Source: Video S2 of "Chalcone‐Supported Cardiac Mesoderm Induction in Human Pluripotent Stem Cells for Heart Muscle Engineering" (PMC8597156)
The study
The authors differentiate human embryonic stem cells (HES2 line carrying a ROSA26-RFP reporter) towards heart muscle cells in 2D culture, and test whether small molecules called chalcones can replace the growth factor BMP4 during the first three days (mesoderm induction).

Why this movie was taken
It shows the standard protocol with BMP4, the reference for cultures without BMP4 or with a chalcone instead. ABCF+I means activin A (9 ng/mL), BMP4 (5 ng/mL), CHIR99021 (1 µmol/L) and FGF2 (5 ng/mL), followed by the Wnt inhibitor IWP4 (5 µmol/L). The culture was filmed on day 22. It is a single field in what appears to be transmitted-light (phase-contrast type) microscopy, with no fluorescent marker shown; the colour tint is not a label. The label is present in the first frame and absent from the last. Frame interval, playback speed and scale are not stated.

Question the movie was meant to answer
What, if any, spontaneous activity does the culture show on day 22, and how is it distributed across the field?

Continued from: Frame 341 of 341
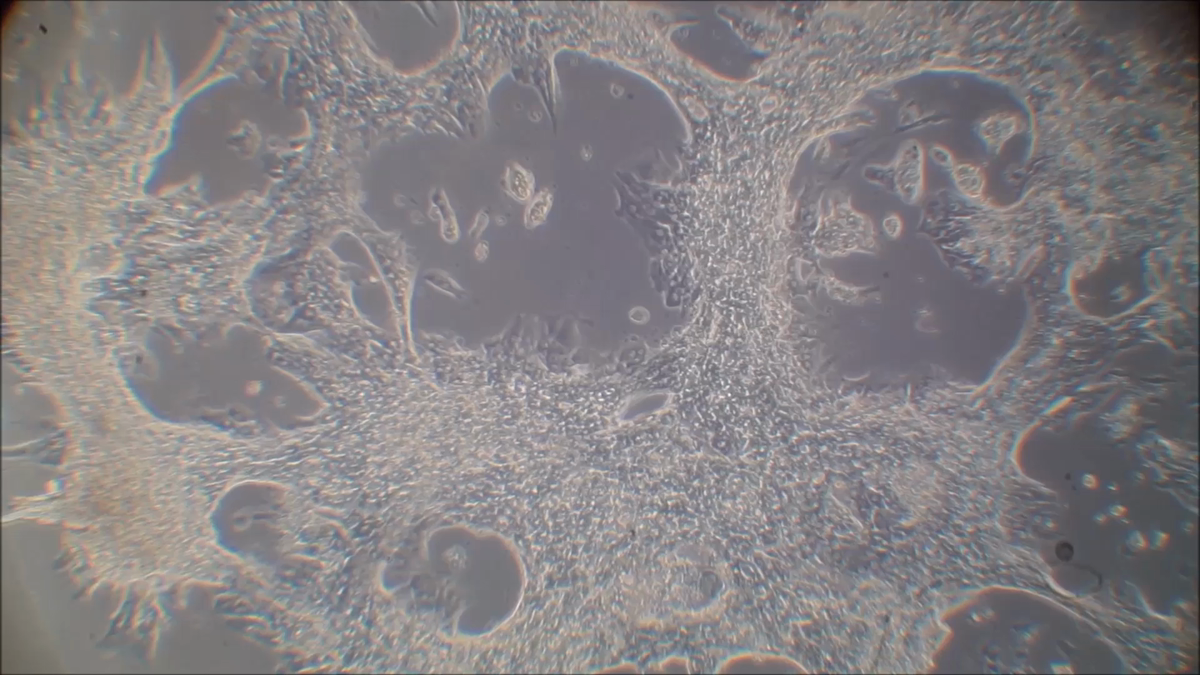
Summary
By day 22, stem-cell derivatives have formed a continuous sheet around cell-poor gaps, and it beats regularly. Contraction starts near frames 35, 93, 151, 210, 268 and 328, so one cycle lasts about 58 to 59 frames. Each beat begins in the tissue beside the smaller gaps on the far side, which shortens by 2 to 3% within two or three frames. The upper part of the band between the two biggest gaps is first stretched, then shortens; the central sheet follows about eight to ten frames after onset and shortens by about 1%. The slit in the dense tissue narrows while the sheet is contracted. The contracted state lasts about 30 frames. The far side then lets go first, and the still-active band briefly shortens to about 2% before the centre also relaxes. This makes the shoulder of the central gap swing toward the band near frames 73, 132, 189, 249 and 308: those swings mark release, not new beats. Frame 19 catches the end of one such release. The sheet returns to nearly the same shape each time. The whole field shifts after frame 312, and the picture is frozen from frame 334, in mid-contraction.

Probably the cardiomyocytes fire spontaneously, shorten after calcium release and relax as calcium is cleared. Voltage, calcium and cell identity are not imaged.

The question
The culture shows recurrent, reversible and regular contraction, most likely spontaneous beating because no stimulation is described. It involves the far-side tissue, the band and the central sheet in a fixed order, which supports coordinated, coupled activity. Shortening is largest and earliest on the far side; because it comes before the centre shortens, it is not dragging by the centre. A source beyond the field could still start each beat. The sheet on the opposite side, around and below the second large gap, moves but shortens little, so much of its motion may be passive. Most isolated islands show no visible beat. In the companion movie without BMP4, the field holds only scattered cells and clusters, and the objects tracked show no cyclic deformation. Without a frame interval, playback speed or scale, beat rate, conduction speed and true displacement are unknown. One field also cannot show differentiation efficiency.

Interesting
1. The same margin moves in opposite directions at the start and end of each contraction, as early-firing and late-firing regions take turns pulling. In hiPSC-derived cardiomyocyte monolayers on rigid dishes, multiphasic local motion is common even where action potentials are identical, and disappears on soft gels (PMC9299844). The motion here is clear; its cause is a good guess. Voltage imaging of the same field, and plating on a soft gel, would test how much is conduction delay and how much is mechanical interaction.

2. The islands inside the gaps mostly hold their shape while nearby tissue moves. They may lack cardiomyocytes, be electrically isolated, or beat too weakly to resolve. I am fairly sure no beat is visible, but unsure why. Troponin T staining and calcium imaging, with local electrical stimulation, would test this.

3. Most gap margins are smooth and curved, but one corner margin, clear at frame 341, has finger-like processes. Smooth edges could reflect contractile tension, and the fingers fibroblast-like cells still anchored to the dish. The shapes are clear; cell identity and tension are guesses. Staining for troponin T, vimentin and paxillin, plus laser cutting of margins to measure recoil, would test both.

